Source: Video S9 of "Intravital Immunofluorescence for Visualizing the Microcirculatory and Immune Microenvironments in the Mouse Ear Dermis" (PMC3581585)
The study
The authors surgically expose the dorsal ear dermis of living, anaesthetised mice, stain it with antibodies against extracellular or cell-surface targets, and film cells in it with a wide-field fluorescence stereomicroscope, without optical sectioning.

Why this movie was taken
It follows blood-borne cells in stimulated tissue. A wild-type mouse received whole blood from a ubiquitin-promoter EGFP mouse, so transfused cells, including red cells, can be green. Red is collagen type IV, a basement membrane component, which outlines vessels, fat cells, nerves and muscle fibres. The related figure also lists Lyve1 in white; none is evident in the two frames seen. The tissue was treated with mouse serum activated by cobra venom factor (a source of anaphylatoxins). The paper says a post-capillary venule was imaged, but no structure is labelled in the frames. Single panel, one image about every 30 s for about 90 min (180 frames); printed clock 21:39:34 to 23:10:58. Scale bar 75 µm.

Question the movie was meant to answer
Where are the green cells relative to the red-stained structures, and how do their position, number and shape change over time, if at all?

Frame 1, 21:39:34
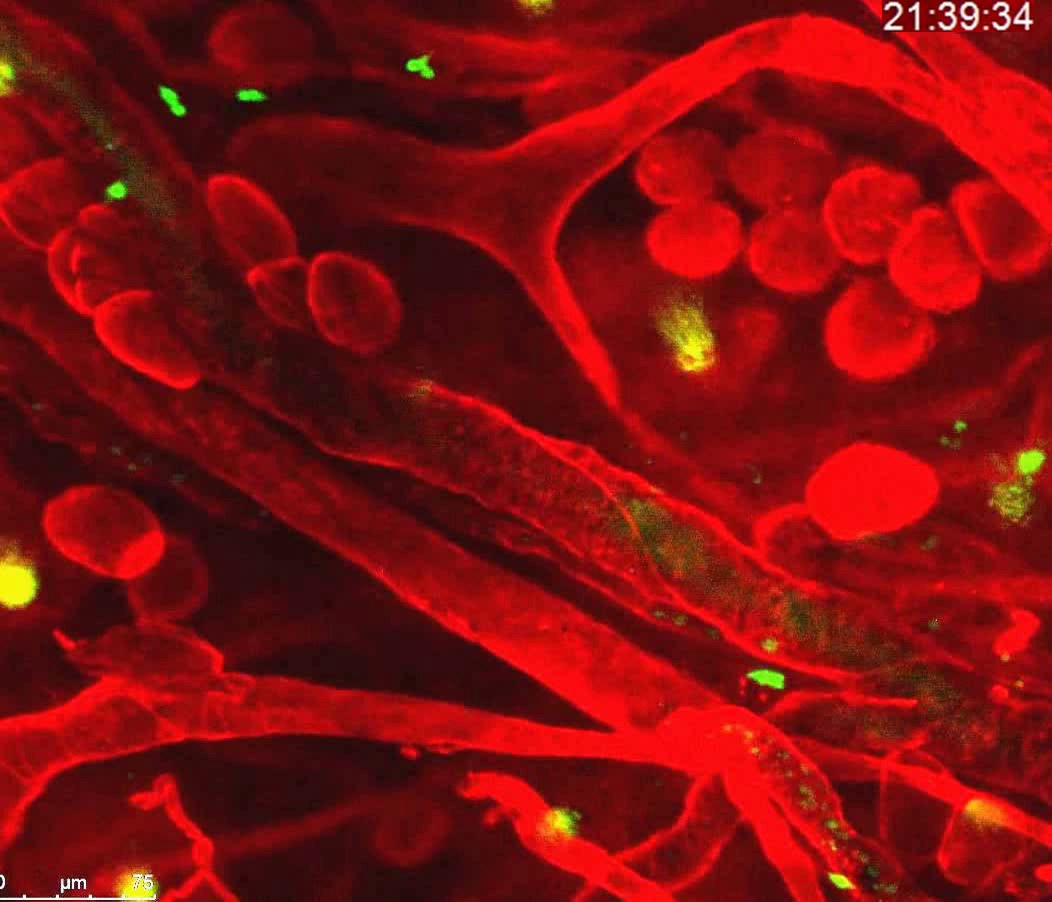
The dermis here is a microvascular bed packed among fat cells. Collagen IV in their basement membranes outlines branching vessels and the rounded adipocytes clustered between them; some long tubes could instead be nerves. Blood normally runs from arterioles through capillaries into post-capillary venules, where leukocytes most readily adhere and cross the wall. Cobra venom factor drives complement activation, so the applied serum should supply C3a and C5a. In other tissues C5a activates and attracts neutrophils, and the experiment asks whether transfused EGFP cells stay in the blood, stick or enter the tissue.

At this point blood is probably flowing: a faint, patchy EGFP haze follows the lumen of the wide, long vessel, as expected if fast cells blur during exposure. Small EGFP specks in a branch near the vessel junction may be slower red cells or fragments. A few bright, compact EGFP bodies, about 10 µm across and so leukocyte-sized, lie beside vessels or apparently between them. Some may already be extravascular, but without optical sectioning they could lie above or below a vessel. Larger blurred patches bright in both channels are probably autofluorescent hair or debris. There is no dense accumulation along any wall yet, and one frame cannot show migration.

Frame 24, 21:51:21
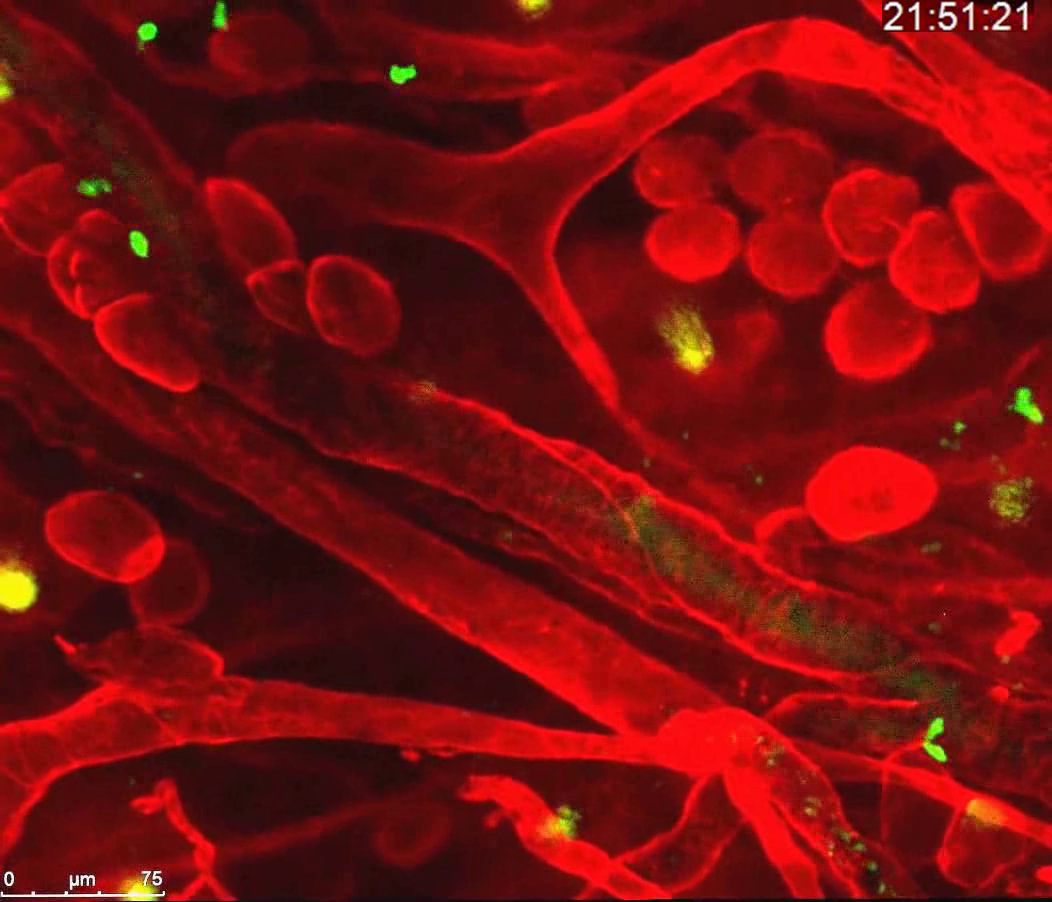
The wide vessel is already capturing leukocytes from blood, and letting some go again, while others crawl outside it. Beside the adipocytes a second round EGFP cell appears complete within one 30-second interval at 21:43, a third is there by 21:49, and one of the three is gone within 30 seconds at about 21:51. Gain and loss this abrupt fit capture and release by the endothelium better than passage through the wall, which usually takes minutes. Farther along the lumen a round cell creeps and pauses from 21:42 to 21:45, covering about 43 µm toward the junction, then vanishes. That is far too slow for free flow, so it is probably rolling or loosely attached, and its heading suggests that blood runs toward the junction. The persistent lumen haze agrees with continuing perfusion.

The EGFP cells beside the vessels are actively crawling leukocytes, probably neutrophils or monocytes, although no marker identifies them. One starts beside the vessel junction and advances about 80 µm along the outside of the wide vessel in 12 minutes. At about 7 µm/min it matches neutrophil migration in other tissues. It changes from a rod to a stretched dumbbell to a forked shape, as expected when actin pushes the front and myosin retracts the rear. Another, near the large fat cell, stretches and doubles back, so there is no shared direction and no clear sign of a C5a gradient.

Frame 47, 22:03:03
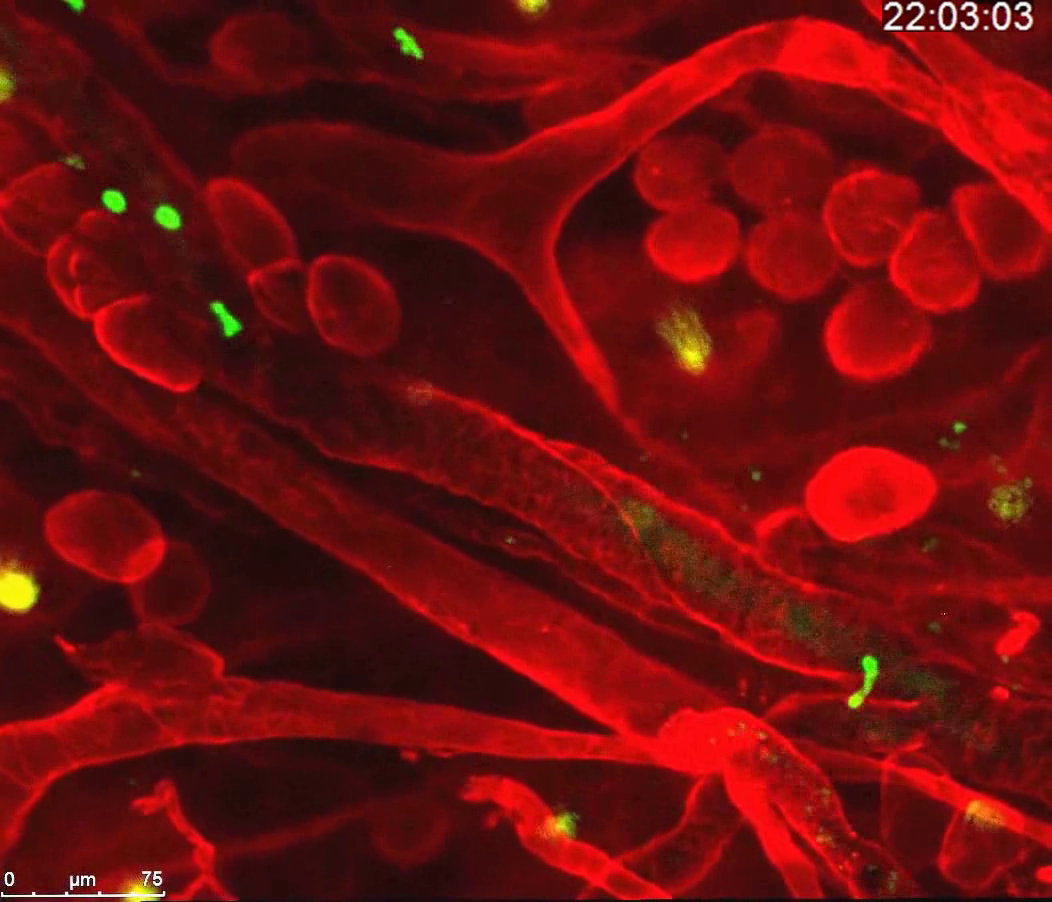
Leukocytes are accumulating where the wide vessel runs between fat cells, probably through capture from blood. Just after 21:55 the EGFP body beside the adipocytes grows by about 60% within 30 seconds, because a complete round cell now overlaps the elongated one already there. The pair looks two-lobed, then separates by 21:58. Mature neutrophils do not divide, and a cell working its way through the wall should emerge over minutes, so the newcomer was most likely brought by the blood and arrested at that spot; projection leaves its depth uncertain. The pair then part, the elongated cell at about 5 µm/min toward the junction and the round one at about 3 µm/min the other way along the vessel. The round cell may therefore crawl against the probable flow, as firmly adherent leukocytes can. A third, round cell also appears whole within 30 seconds, at 22:02.

Near the junction, the forked cell lingers and reshapes for several minutes, then doubles back and stretches across the wide vessel's edge. It could be crawling over or under the wall rather than through it. Other cells wander out of view, so there is still no common heading. The lumen haze fades between the adipocytes, perhaps from reduced flow or labelled-cell content, or bleaching, but persists nearer the junction.

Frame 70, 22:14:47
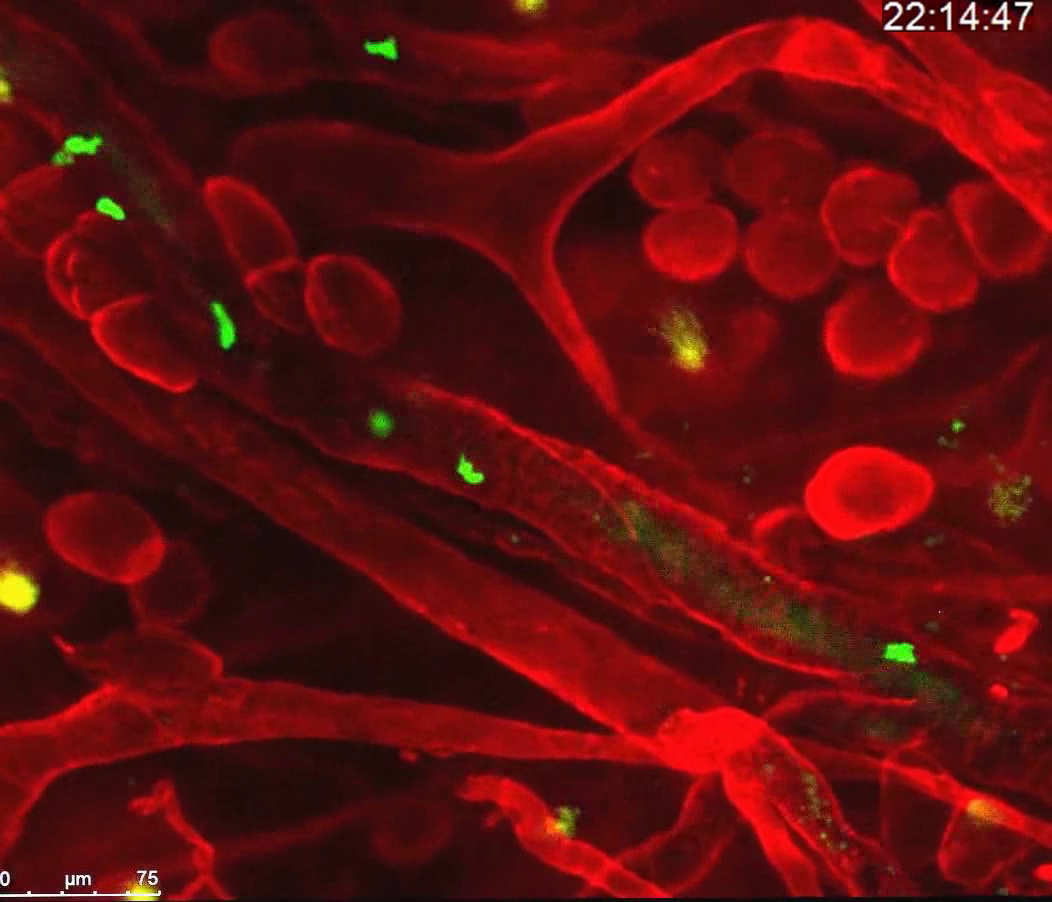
Leukocytes are still being recruited along the wide vessel, and newly arrived round cells are now polarising. The two cells that were round at 22:03 stay round until about 22:07, then stretch and crawl by 22:09-22:11, one toward the adipocyte cluster. A cell first seen within the vessel outline at 22:08 likewise becomes lobed and forked while barely moving. This fits firm adhesion followed by actin-driven spreading and crawling; in other venules LFA-1 mediates the adhesion, and Mac-1 binding to endothelial ICAM-1 the crawling [PMC3603207].

A second newcomer, seen by 22:11, remains round and soft-edged; it is probably held at another depth, perhaps against the far wall. The elongated cell between the adipocytes bends but hardly advances. The junction cell shortens, stretches and forks, then shifts back over the lumen, so crossing its edge was not clear evidence of exit. No transmigration is resolved.

The lumen haze partly returns between the adipocytes while static autofluorescent bodies keep dimming, so bleaching alone cannot explain its earlier fading; flow or labelled-cell content probably varies too.

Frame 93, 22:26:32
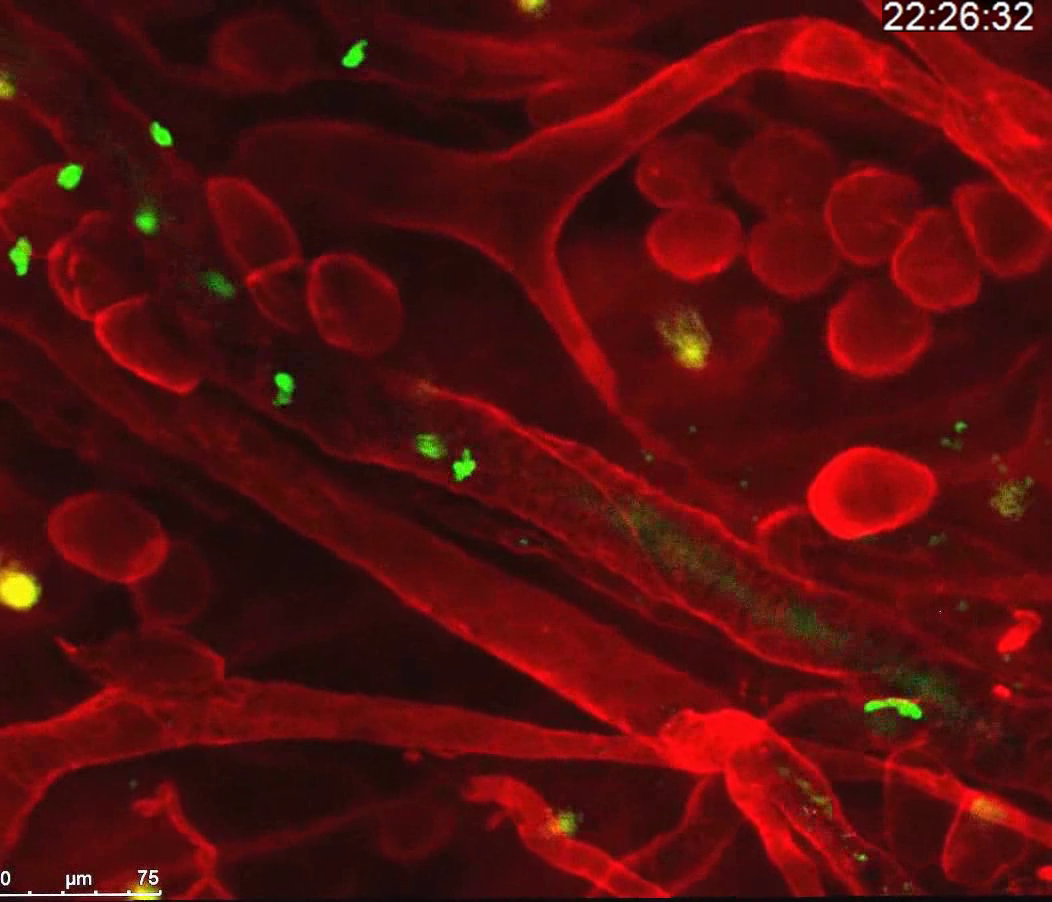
Recruitment along the wide vessel continues, while leukocytes that arrived earlier disperse. Three compact EGFP cells occupied its stretch by the adipocytes at 22:14; about six do now. Two newcomers appear within the vessel outline between 22:19 and 22:21, each round and complete within 30 seconds and then moving slowly, so they are probably cells arrested from blood rather than free-flowing. One then blurs and dims, probably moving deeper. A faint speck beside the adipocytes nearly vanishes, then strengthens over about two minutes, and a bright whole cell lies there by 22:26. This slower appearance fits one cell surfacing from below, perhaps through the wall, but continuity is uncertain.

The strongest case for interstitial migration is a leukocyte that forks and crawls about 50 µm from the vessel edge across the adipocytes by 22:24, at 5-6 µm/min. Its neighbour crosses the vessel outline the opposite way, so again no common gradient is evident.

The soft, round cell stays put until about 22:22, then moves toward the forked cell at about 4 µm/min. That is a crawling pace, so it has probably begun to migrate while still adherent rather than lost its hold. The junction cell backtracks, then stretches thin beside the vessel edge, perhaps squeezing along matrix.

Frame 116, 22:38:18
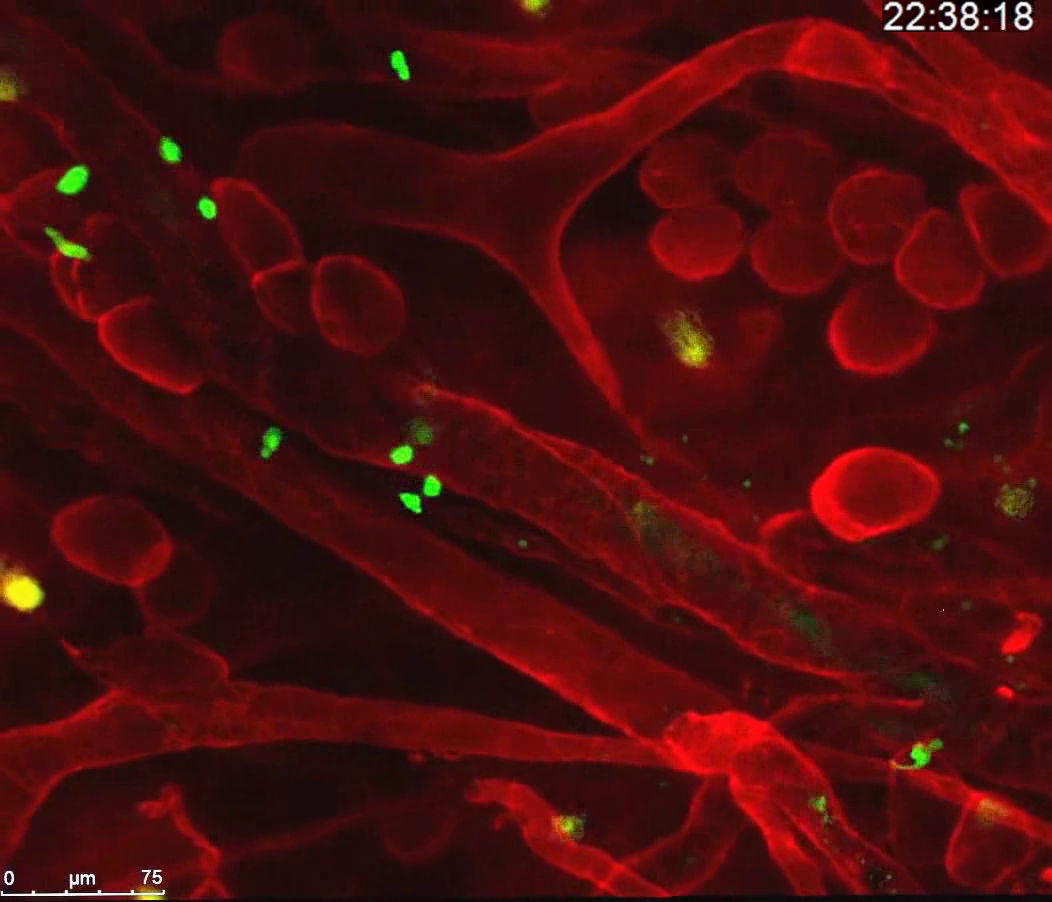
Leukocytes that had been crawling within the wide vessel's outline now reach its lower edge and slip into the gap beyond, the clearest sequence so far that fits emigration. The formerly forked cell flattens along this edge by 22:29 and lies in the gap from 22:33. The soft, round cell follows to the same place, overlaps it near 22:32, and lies sharp and mostly outside by 22:34. It then slides back onto the edge by 22:36, so reaching the gap is not final, or it is passing over or under the vessel. At 22:36 a third cell appears whole and round within 30 seconds, inside the outline about 15 µm from this edge, so it was probably arrested from blood. Toward the adipocytes, probably upstream, another leukocyte stretches across the same edge at 22:32, then recompacts in the gap between the vessels. Repeated exit along one stretch suggests a permissive wall, but projection leaves that unproven.

The dim, blurred cell travels about 115 µm along the vessel axis at roughly 10 µm/min toward the junction, probably crawling on the deeper endothelium, where integrin adhesion resists flow. A second blurred cell sharpens beside an adipocyte, so it has probably climbed toward focus.

The junction cell folds up and crawls away from the vessel. Another squeezes across an adipocyte's edge, while its neighbour barely moves.

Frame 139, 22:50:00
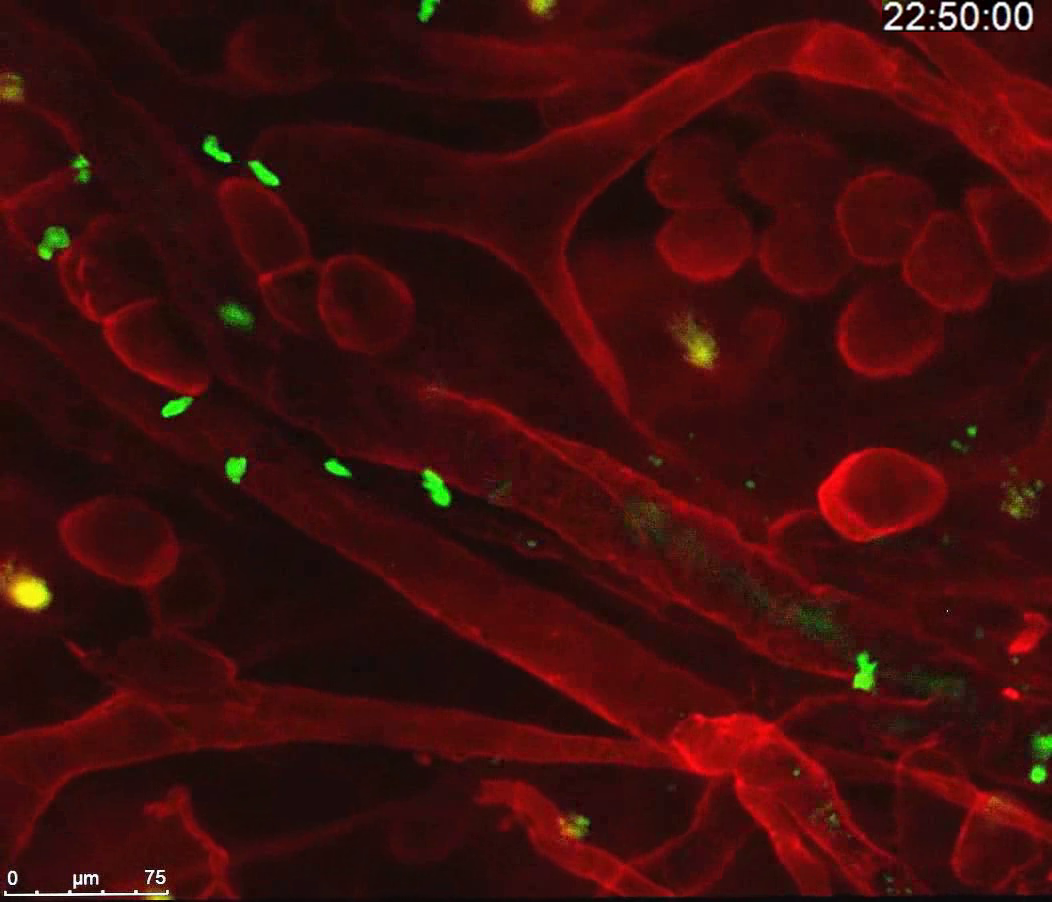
One leukocyte now gives the most complete sequence so far that fits recruitment: arrest, polarisation and exit. Two EGFP cells absent at 22:40 lie within the wide vessel's outline between the adipocytes at 22:42, probably caught from the blood. The sharper one starts compact, forms a wedge and then lobes, reaches the adipocyte-side vessel edge by 22:46, and lies stretched in the gap outside by 22:50, covering roughly 33 µm at about 4 µm/min. Its partner barely moves, then dims and blurs, so it is probably deeper. Arrest alone evidently does not commit a cell to rapid exit, although projection still hides the wall crossing itself.

The cell that appeared within the outline at 22:36 elongates, reaches the lower edge by 22:43 and joins the two already there. When this clump loosens, one cell lies free in the gap by 22:46 and two stay together at the edge, so three leukocytes have now reached one short stretch of wall. A pair on the opposite side touches and separates repeatedly as it moves outward past an adipocyte. The junction cell, which had left the vessel, crawls back to its edge. Exit on both sides and this return argue against one dominant chemoattractant direction; local cues or random search fit better.

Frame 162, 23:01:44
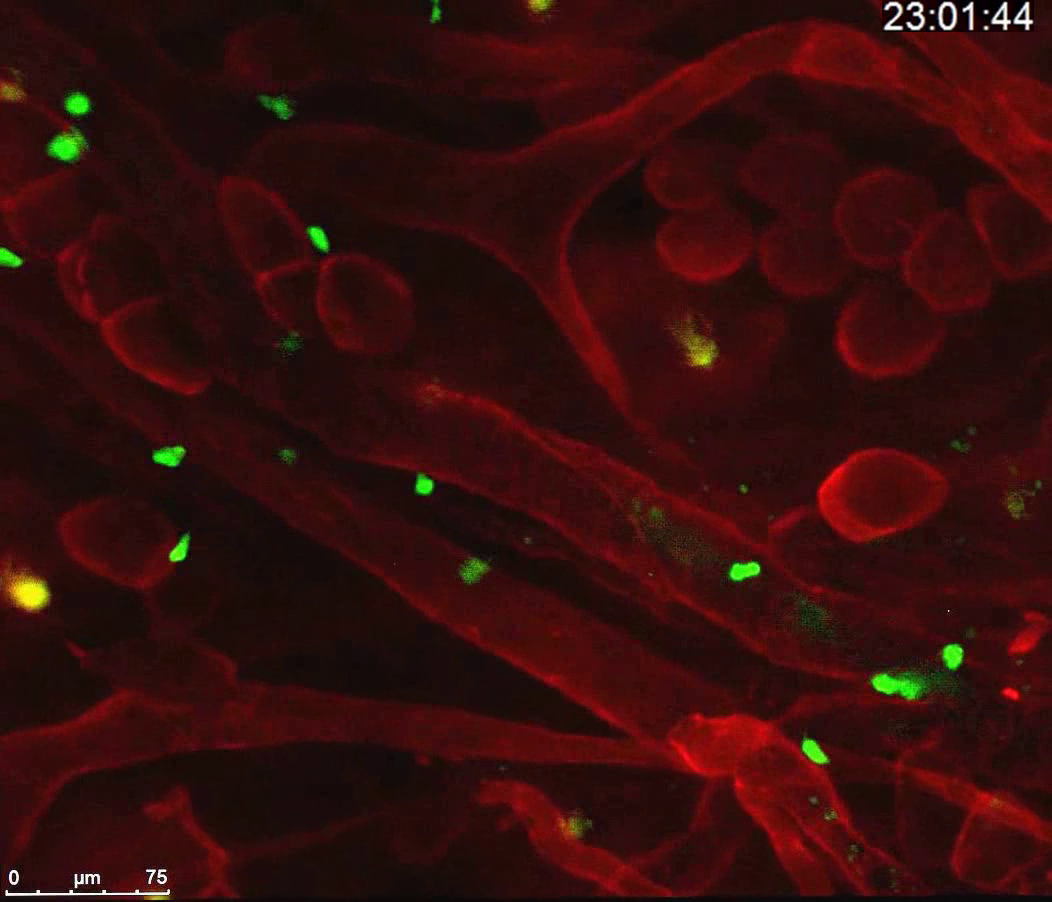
Recruitment and dispersal now run side by side: new leukocytes keep arresting in the wide vessel while those already outside spread through the tissue. A round EGFP cell appears within its outline at 22:59, stops there and elongates in place by 23:01, so polarisation can begin within about two and a half minutes of arrest. Another round cell does not stop: if the bodies seen from 23:00 to 23:01 are one cell, it moves along the lumen toward the junction at roughly 50-90 µm/min and is then gone, as expected of slow rolling. Nearer the junction, a soft, round cell creeps in at roughly 6 µm/min, then sharpens and stretches. In the corner between vessel and adipocytes, where a cell had faded away by 22:52, a faint spot strengthens into a whole cell by 22:56. The same corner showed this at 22:26, so it may be a gap through which cells sink and surface, though a neighbouring cell vanishes just then and could be the source.

Two cells from the gap cross onto the neighbouring tube; one reaches an adipocyte beyond it at about 4 µm/min. They stay sharp, so they probably crawl over the tube. The double body at the lower vessel edge resolves into two cells: one stays, while the other moves onto that tube and blurs.

The adipocyte-side pair separates. One follows a fat cell's basement membrane, pushes into the cleft beside its neighbour by 22:59, then retracts, as if probing for a path. The junction cell leaves the vessel again, about 43 µm away, so its earlier return was only temporary.

